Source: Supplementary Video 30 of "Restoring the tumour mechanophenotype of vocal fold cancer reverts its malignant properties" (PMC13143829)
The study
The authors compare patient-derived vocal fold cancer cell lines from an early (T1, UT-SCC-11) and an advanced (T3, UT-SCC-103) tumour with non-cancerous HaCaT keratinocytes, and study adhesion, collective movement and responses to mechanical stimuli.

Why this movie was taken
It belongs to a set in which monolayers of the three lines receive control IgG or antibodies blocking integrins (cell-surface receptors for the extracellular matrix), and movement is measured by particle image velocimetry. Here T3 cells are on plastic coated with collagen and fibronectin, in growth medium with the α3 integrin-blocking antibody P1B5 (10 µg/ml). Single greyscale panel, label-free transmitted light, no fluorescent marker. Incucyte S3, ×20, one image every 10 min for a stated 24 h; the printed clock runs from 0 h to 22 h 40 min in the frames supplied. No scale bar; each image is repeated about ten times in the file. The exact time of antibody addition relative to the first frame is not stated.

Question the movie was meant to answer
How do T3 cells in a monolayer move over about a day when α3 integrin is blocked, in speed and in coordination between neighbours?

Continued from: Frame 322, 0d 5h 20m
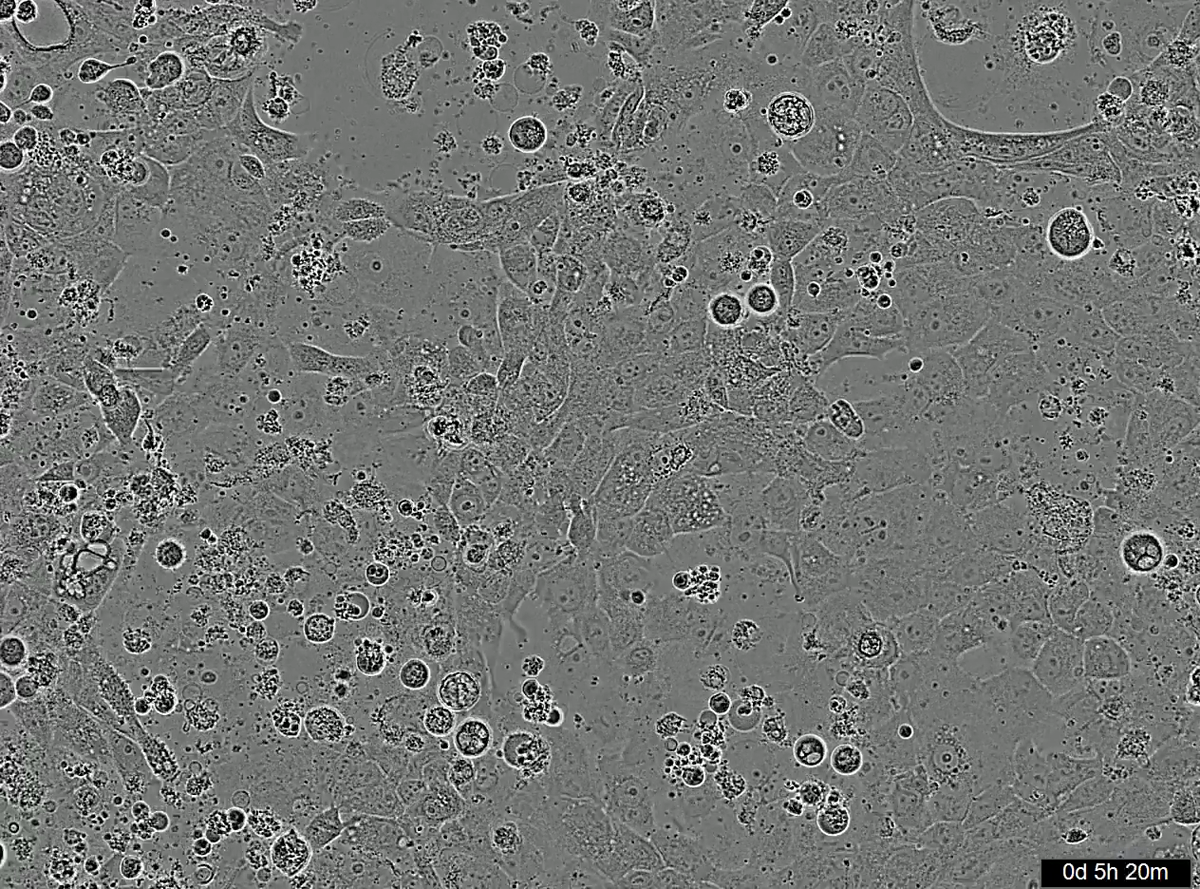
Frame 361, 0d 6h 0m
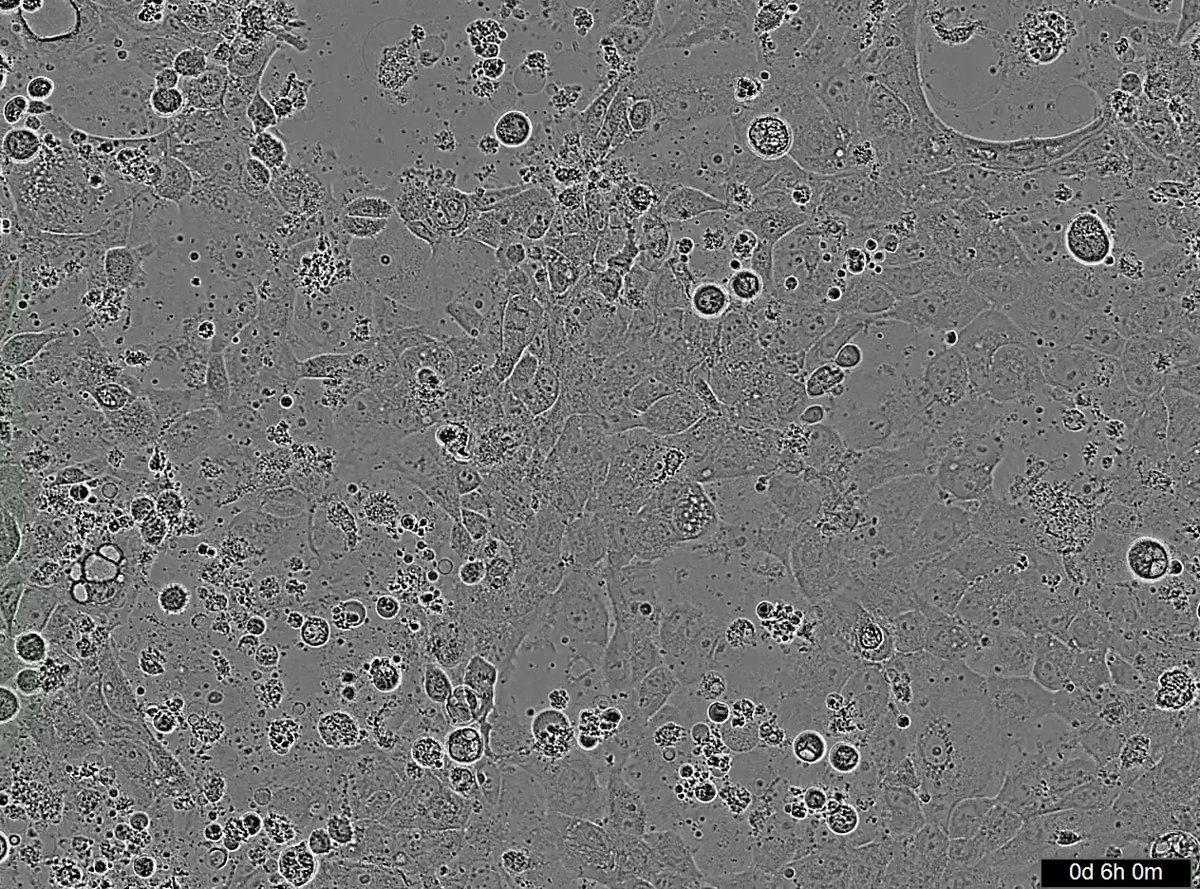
The T3 cells keep turning contraction into fresh spreading, so their grip on collagen and fibronectin remains renewable under presumed α3 blockade. At lower left, the elongated pair flattens progressively and is broad and faint by 6 h, and a compact group above it spreads by 5 h 40 min. In the opposite direction, cells beside the upper-left border become round and the triangular margin cell there narrows, while tapered cells appear at the edge of the lower-central sheet.

Traction changes in short bursts. Beside the small gap in the right-hand sheet, a polygonal cell stands out at 5 h 30–5 h 40 min, then loses its outline; the granular oval cell nearby shifts up and left by about its diameter, perhaps pulled as local tension redistributes. Rounded cells elsewhere drift differently or barely move.

In the vacuolated cell, many small vacuoles give way to a few large ones by 5 h 30 min that persist, favouring fusion over the emptying I suggested. The bare area remains open.

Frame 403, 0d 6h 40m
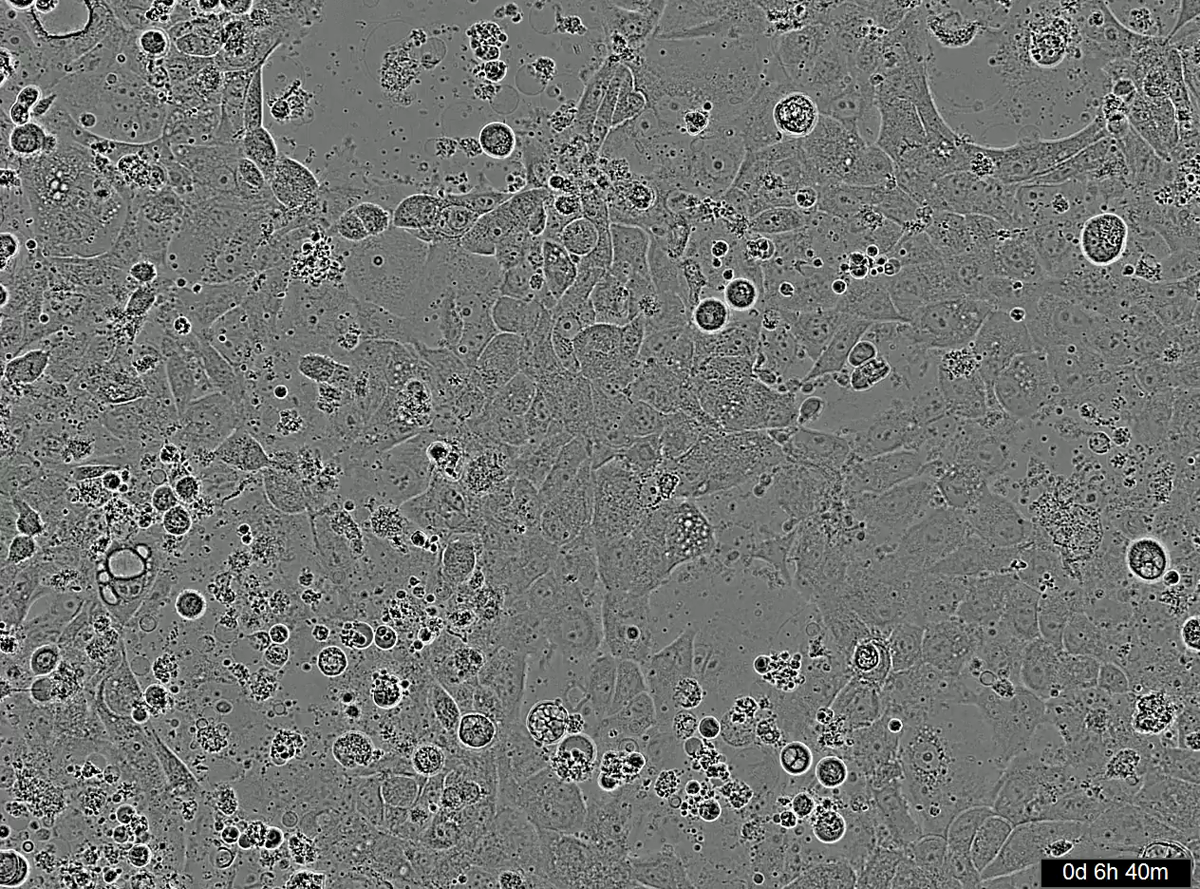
The T3 cells keep rounding, dividing and respreading, while tension reshapes the sheet around its thinnest parts. At the left edge, one compact cell gives way to two small touching ones between 6h 20 and 6h 30 min, probably a division, though no furrow is visible; below them, a round cell begins to flatten. Cells bordering the bare area stay compact, or draw out into a spindle-and-oval chain on its left side, and the area does not shrink while they do. The upper-right gap, by contrast, begins to fill.

In the lower-central sheet, a smooth area becomes sharply bounded by 6h 40 min, with concave edges between pointed cells, as expected if anchored corners hold while edges retract. A faint nucleus at its upper side suggests that it is probably not bare but covered at least partly by a very thin, widely spread cell.

Transport is still local: the vacuolated cell and its rounded neighbours shift right together, a lower-right group drifts down and left, and one large rounded cell travels up and right after 6h 20 min. Within the vacuolated cell, adjoining vacuoles give way to one dominant vacuole, further supporting fusion.

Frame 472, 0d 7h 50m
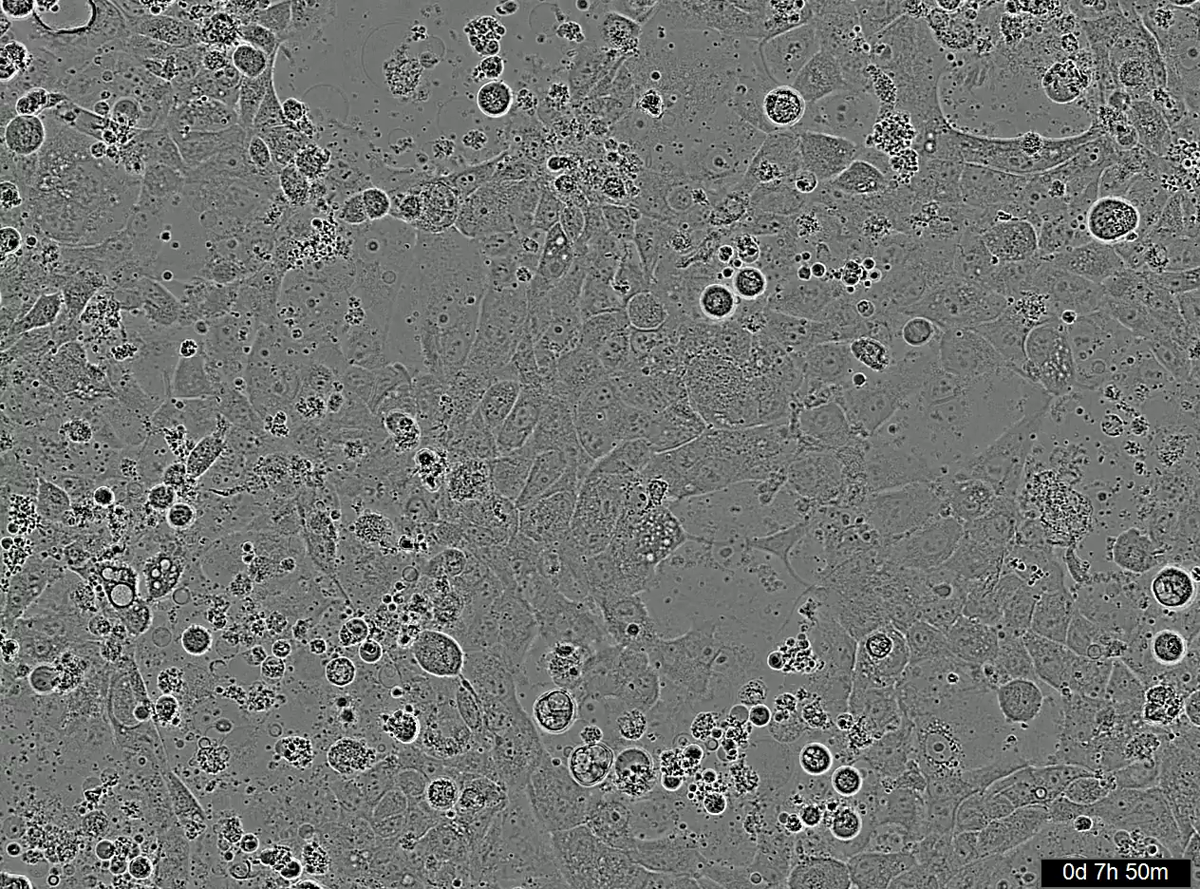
The T3 cells still contract and partly release their matrix grip under presumed α3 blockade. In the lower-central region, a flat cell draws into a long spindle by 7h 10 min, then shortens into a refractile oval with a tail, as if its body contracts faster than one attachment lets go. At lower right, a shield-shaped cell becomes smoothly round by 7h 30 min; mitotic entry is plausible, but no division is visible. Below the upper-right gap, a blebby cluster replaces flat cells around 7h 20 min, probably marking death of unknown cause.

The vacuolated cell corrects my one-way fusion reading: its dominant vacuole breaks down by 7h, many smaller ones follow, and a new large one forms by 7h 20 min. By 7h 50 min two vacuole-bearing bodies lie side by side, through division, fragmentation or separation of overlapping cells.

Open space is being filled: the upper-right gap loses more than half its area, and the bare area falls to about a third of its original size. The smooth lower-central area widens, but the nucleus within it shows a thin cell being stretched rather than simple tearing. Rounded cells drift up near the bare area, down at lower left and rightward at lower right, so coordination remains local.

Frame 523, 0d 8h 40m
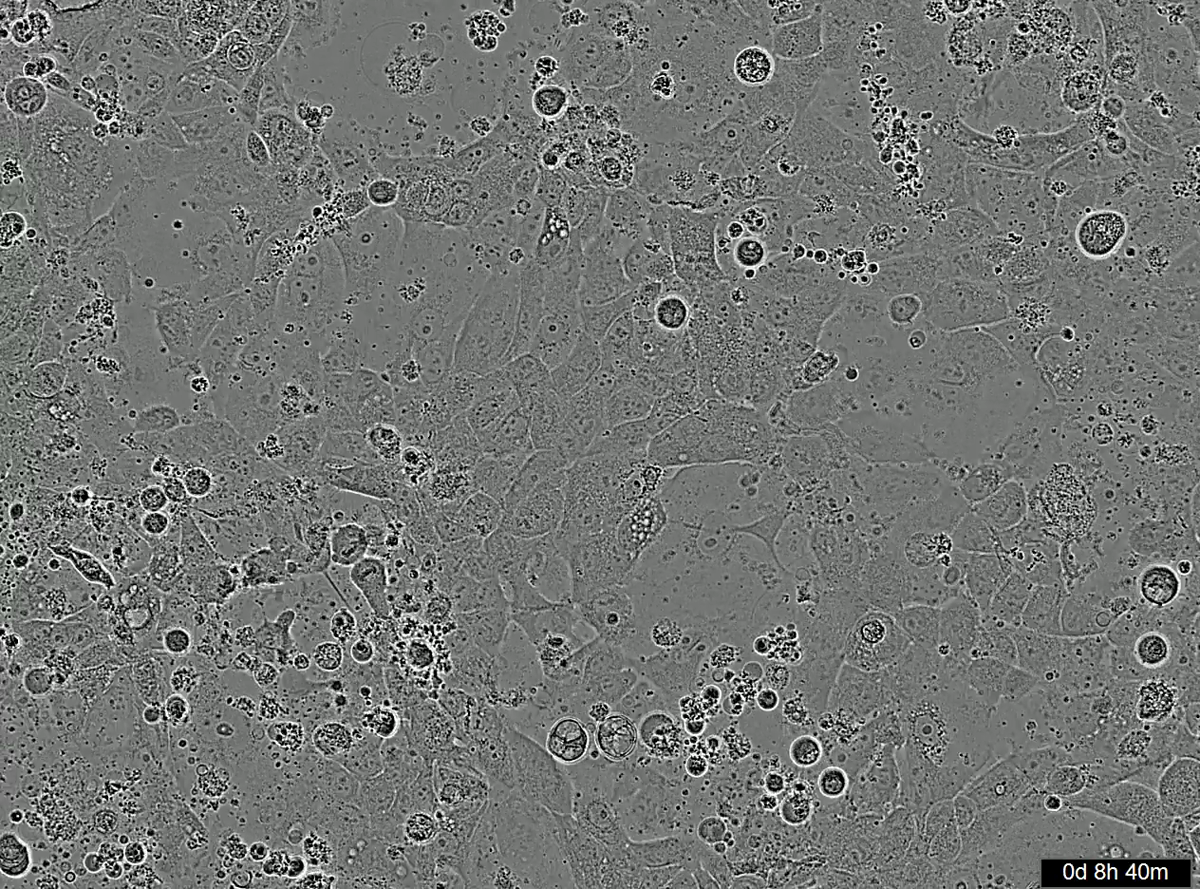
The T3 sheet tears open in the lower-left region, where contractile tension seems to exceed adhesion. From 8h 10 min cells there develop concave edges, and by 8h 30 min they have pulled apart, joined only by thin strands. Ten minutes later these cells are compact, two of them tailed, and one small body is left in the gap. The strands are probably retraction fibres or last cell-cell contacts, so a few anchor points hold longest. Weaker grip through α3 could favour such tearing, but loss of a dying neighbour could too.

Elsewhere the sheet seals: the upper-right gap is almost completely covered by thin cytoplasm by 8h 40 min. In the smooth lower-central area a nucleus with its nucleolus is now plain, so this is a very thin, spread cell with neighbours drawn taut around it.

The tailed refractile oval cell beside the tear turns granular and blebby between 8h 10 and 8h 20 min, suggesting death; its earlier contraction may have been an early step towards that. The two vacuole-bearing bodies, by contrast, flatten, so they retain adhesion. In the upper centre, two neighbouring rounded cells separate, one left, one upward, mostly after 8h 20 min: coordination remains local.

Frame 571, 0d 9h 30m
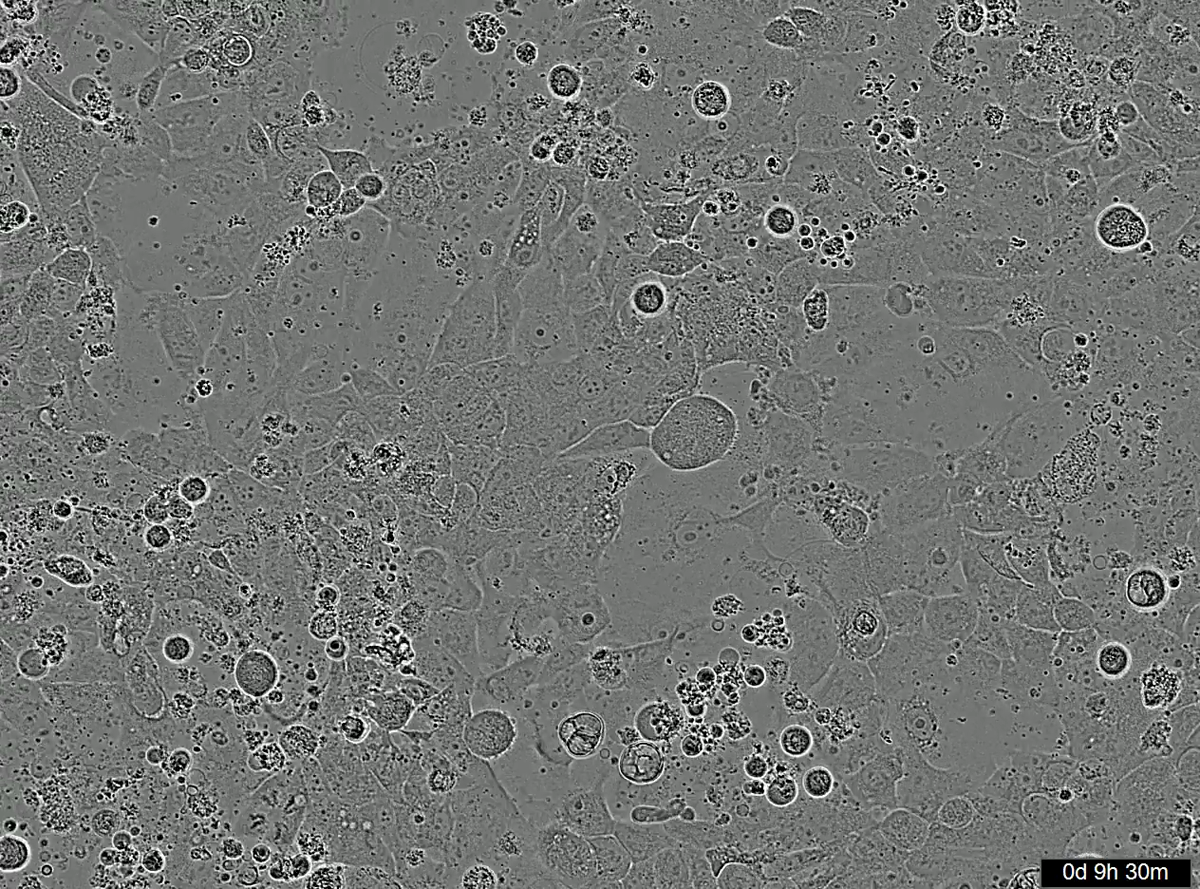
Rounding, division and respreading now run side by side in the T3 sheet, and free space is closing. The upper-right gap is sealed and the original bare area, static over the previous interval, shrinks from about a third to a quarter of its first size. Above the thin lower-central cell, a very large flat cell becomes oval between 8h 50 and 9h, then nearly spherical by 9h 30 min, while a left neighbour stays stretched towards it. Its smooth outline fits mitotic entry, perhaps in a polyploid cell, though detachment is possible. Two other cells, lower-central and lower-left, also become smooth spheres, the latter leaving a curved trailing edge.

Above the lower-left tear, a compact cell becomes dumbbell-shaped by 9h, probably a cleavage furrow, then two tapered cells that flatten by 9h 20 min.

The torn cells respread mostly within 20 minutes, so that rupture was more reversible than I implied; some matrix grip survives presumed α3 blockade. In the upper centre, rounded cells drift apart, two leftward and one up and right, so coordination remains local.

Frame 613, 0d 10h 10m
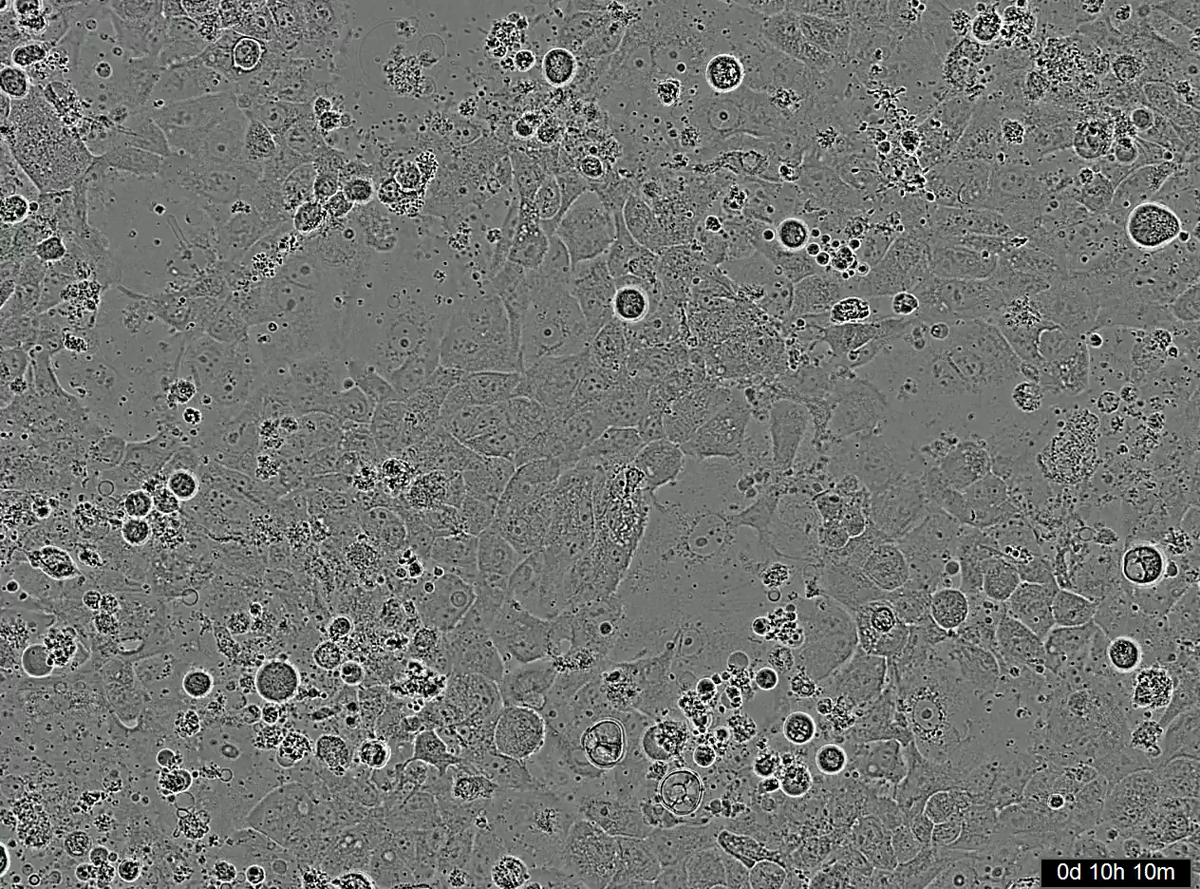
The giant T3 cell abruptly leaves its rounded state, probably by dividing. Its sphere becomes a cleft, blebbing, granular body by 9h 40 min, as cells often bleb during cytokinesis; smaller compact cells with sharp shared borders occupy its place at 9h 50 min, and flat polygonal or elongated cells do by 10h 10 min. Several daughters from a polyploid cell is possible, but without visible chromosomes, respreading that exposes its neighbours also fits. Either way, the space it opened is largely refilled, so adhesion recovers quickly despite presumed α3 blockade.

The other two smooth spheres, lower-left and lower-central, stay round, and a polygonal cell on the right rounds by 10h. Beside the bare area's border, a blebby, granular body emerges, probably a dying cell, yet thin cells keep spreading inward and only about a fifth of that area remains uncovered.

Rounded cells across the lower sheet shift rightward, but the lower-left sphere does so mainly by 9h 40 min and the lower-central one after 9h 50 min, so a shared direction does not mean synchronous flow.

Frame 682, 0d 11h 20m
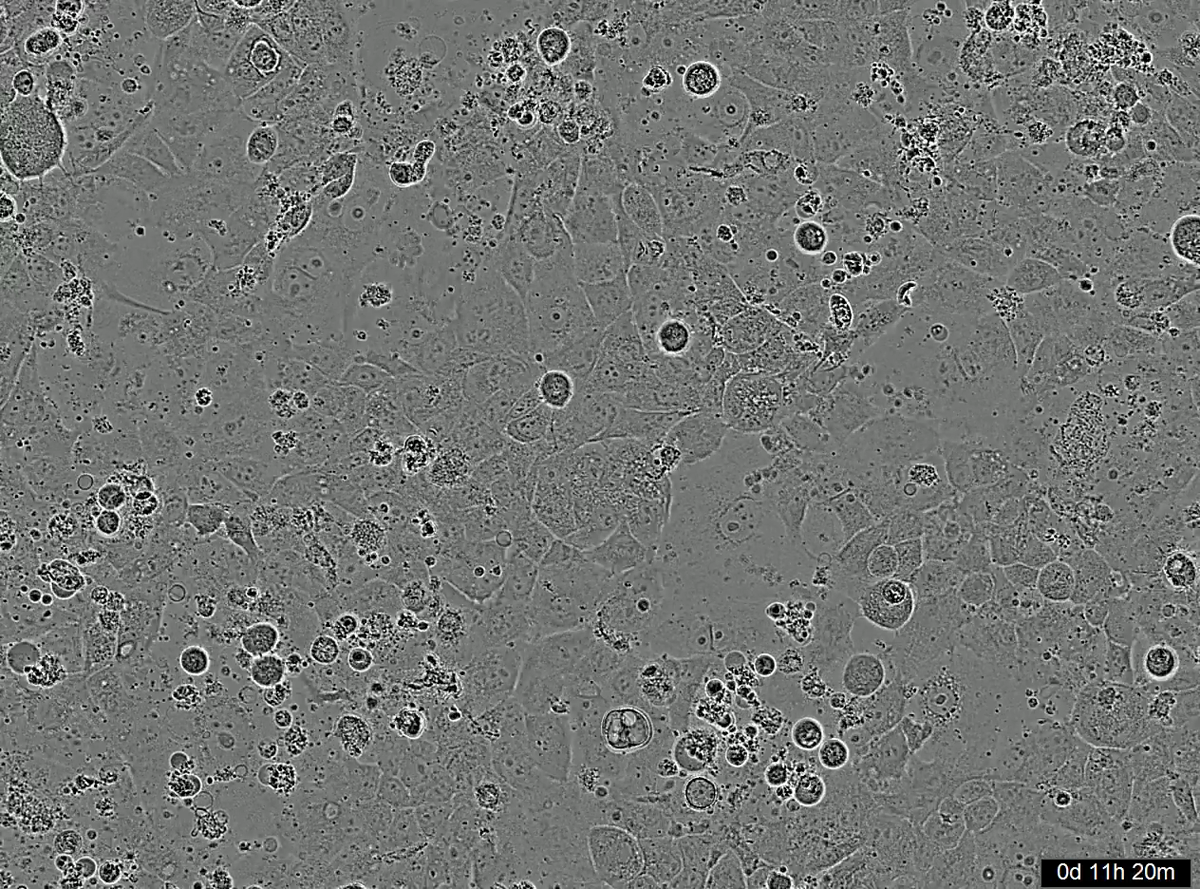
The T3 cells complete a clear mitosis under presumed α3 blockade. The large smooth sphere at lower left stays round through 10h 50 min, elongates with a waist by 11h, and is two touching round daughters by 11h 20 min. Its long rounded phase was therefore mitosis, with the split itself taking tens of minutes. Above it, a flat cell becomes angular around 10h 40–10h 50 min and two tapered cells lie there by 11h 20 min, perhaps dividing without full rounding, though a neighbour contracting is possible.

Elsewhere contraction goes through partial release: a central cell becomes pear-shaped with an upward tail at 10h 30 min, moves towards it and is round by 11h 20 min. The giant triangular cell at the upper-left border also draws in, mostly after 10h 40 min, into a refractile oval, its corners detaching as its body shortens. Both could be entering mitosis.

Several rounded cells on the right drift rightward by about a diameter, but one in the upper centre goes left, so coordination is regional at most.

